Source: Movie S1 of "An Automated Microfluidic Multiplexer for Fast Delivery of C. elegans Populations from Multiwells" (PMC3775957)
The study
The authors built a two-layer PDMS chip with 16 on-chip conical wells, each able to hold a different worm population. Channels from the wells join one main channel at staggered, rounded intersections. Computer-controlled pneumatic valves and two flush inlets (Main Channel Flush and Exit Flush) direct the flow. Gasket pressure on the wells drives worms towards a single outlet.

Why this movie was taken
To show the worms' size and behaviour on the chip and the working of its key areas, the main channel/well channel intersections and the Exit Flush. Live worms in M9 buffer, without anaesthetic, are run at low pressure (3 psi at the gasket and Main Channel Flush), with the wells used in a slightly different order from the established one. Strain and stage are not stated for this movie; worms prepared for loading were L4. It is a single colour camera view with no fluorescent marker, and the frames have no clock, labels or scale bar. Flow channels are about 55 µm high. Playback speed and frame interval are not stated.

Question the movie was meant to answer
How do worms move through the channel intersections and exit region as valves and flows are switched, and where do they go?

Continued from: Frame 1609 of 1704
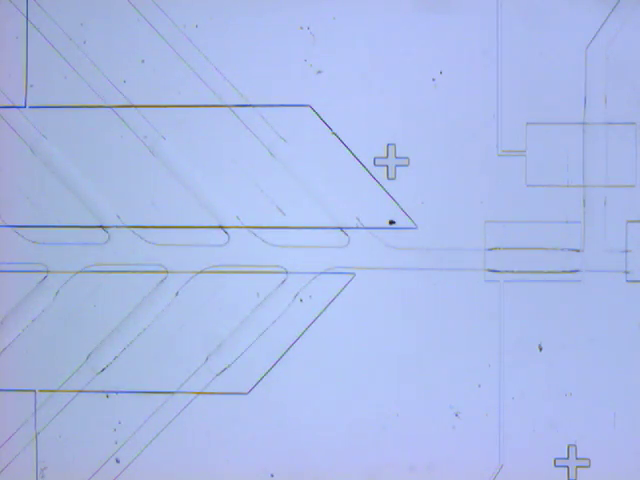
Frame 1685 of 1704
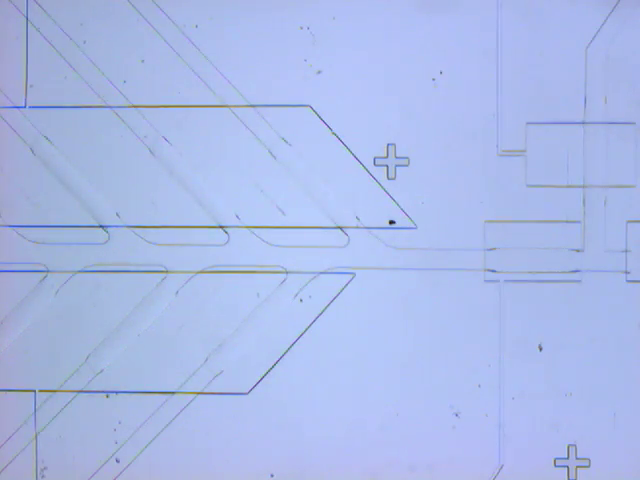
The chip finishes flushing and begins to shut its exit, with no worm in the well channels, junctions, main channel or exit region. Early in the interval the walls beneath the gate that last released worms become clearer still, then fade in parallel across its bank by about frame 1666. The membrane is therefore probably held off by flush pressure at first and seats late, holding any remaining animals upstream.

Near frame 1666 the opposite well valve starts to pale, just as it did late in the two earlier flushes, so it is probably beginning to vent again.

The flush persists until the last samples. Then, near frame 1684, the Exit Flush valve darkens on schedule, but this time the next valve downstream does not reopen; instead the main-channel walls begin to fade beneath the exit valve and its outline darkens. All three exit valves are probably being pressurised, although the Exit Flush branch walls remain visible, so its seal is uncertain.

The clear region fits flow carrying worms out faster than they could turn back. Smears beyond the exit valve in earlier transfers show animals getting that far, but their arrival at the outlet is never shown.

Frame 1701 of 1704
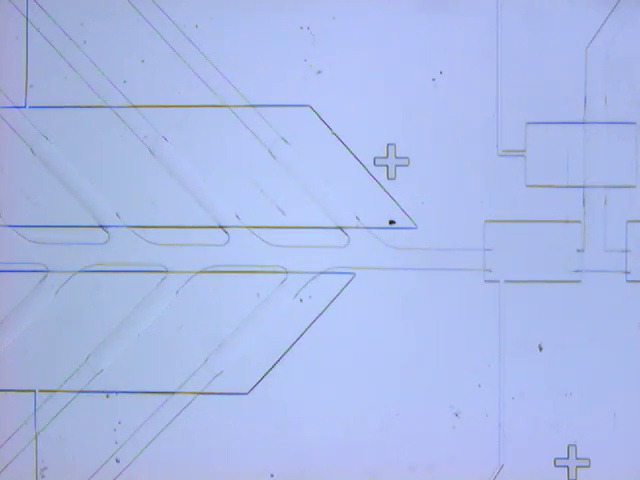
The chip has finished closing the exit, so any worms still in the wells are probably held with no open route to the outlet. At the start, main-channel walls still showed faintly beneath the exit valve. Within a few frames they stop at its two edges, and they stay that way, so the membrane seated quickly and held, far faster than the well gates seat.

The Exit Flush valve and the next valve downstream keep their dark outlines. One Exit Flush branch wall still shows beneath its valve, so that seal stays unproven. Both well-valve banks look unchanged: the bank that had begun to relax stops partway, so no further population is released.

No worm is left in the channels, junctions or exit region, so none was trapped in view as the exit closed. The exit is back in its starting state, after six transfers in which flow outpaced the worms' swimming.

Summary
Gasket pressure pushes live *C. elegans* in M9 from a well down a channel to the main channel, with pneumatic membranes as gates. Body-wall muscle keeps bending the worms, but flow sets their direction. With no clock, times are frame numbers. The exit is shut at frame 1 and opens near 20. Six transfers follow, probably one population each: about 67–154, 340–454, 625–772, 889–1033, 1177–1312 and 1444–1573. The channel in use alternates between the two banks and steps away from the exit after each pair. Parallel channels open together, but worms use only one, so well pressure or an upstream valve probably selects the population. Well gates open slowly and close faster; most channels clear first, but the fourth gate begins closing while a last worm is still beneath it. Exit Flush phases follow transfers two, four and six (about 494–572, 1050–1128 and 1604–1684). The whole cycle repeats every 555 frames or so, as expected for a timed programme rather than one that reacts to worms. The exit is shut again after frame 1684.

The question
The movie largely answers it. Worms travel down the one active well channel, bent and often in groups, turn downstream at the junction and leave past the exit valve. Smeared bodies round the junctions at frames 412, 451 and 1015, lie in the main channel in five of the six transfers, and lie beneath or beyond the exit valve at 103, 652, 772, 1003, 1015, 1222, 1255 and 1492. None is seen in the side branch or in a neighbouring channel. Tiny specks in the fifth transfer move at the same pace as the worms, so the animals ride the flow. Two exceptions occur as flow stops: a worm hovers and flexes before the junction (1021–1030), and a small body drifts back toward its well behind the closing second gate (469–493). During the Exit Flush, the main-channel walls darken and the half-closed gate sharpens again, so M9 is probably pushed back into the chip; a companion movie labels a matching step "flush-back". That direction, and arrival at the final outlet, are not shown.

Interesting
1. A worm just short of the fourth junction changes shape from bent to hooked to S while hardly moving (1021–1030), so muscle bending continues when transport stops. The tight curves under the low ceiling may mean that confinement shifts swimming toward a crawling-like waveform; greater external resistance shortens the bending wavelength in other work [PMC4277086]. Confidence is moderate for active bending, low for the gait change. High-speed curvature tracking of live and muscle-paralysed worms, at several channel heights with the flow stopped, would test it.

2. Transport varies: worms in the first and third transfers cover roughly a body length or more per frame, those in the fifth only about two-thirds, and a trailing worm can gain on its leader near a junction (1195–1198). Longer flow paths, lower well pressure, wall contact or posture could contribute. Confidence is moderate for the difference, low for the cause. Beads and paralysed worms run from every well at one pressure would separate these.

3. Specks arrive with the fifth group (about 1180–1336) and keep coming after its last worm. They look too short for larvae beside L4-sized worms, so they may be eggs, which would imply some gravid adults, or debris. Confidence is low. Collecting and imaging the effluent, then checking for hatching, would tell.

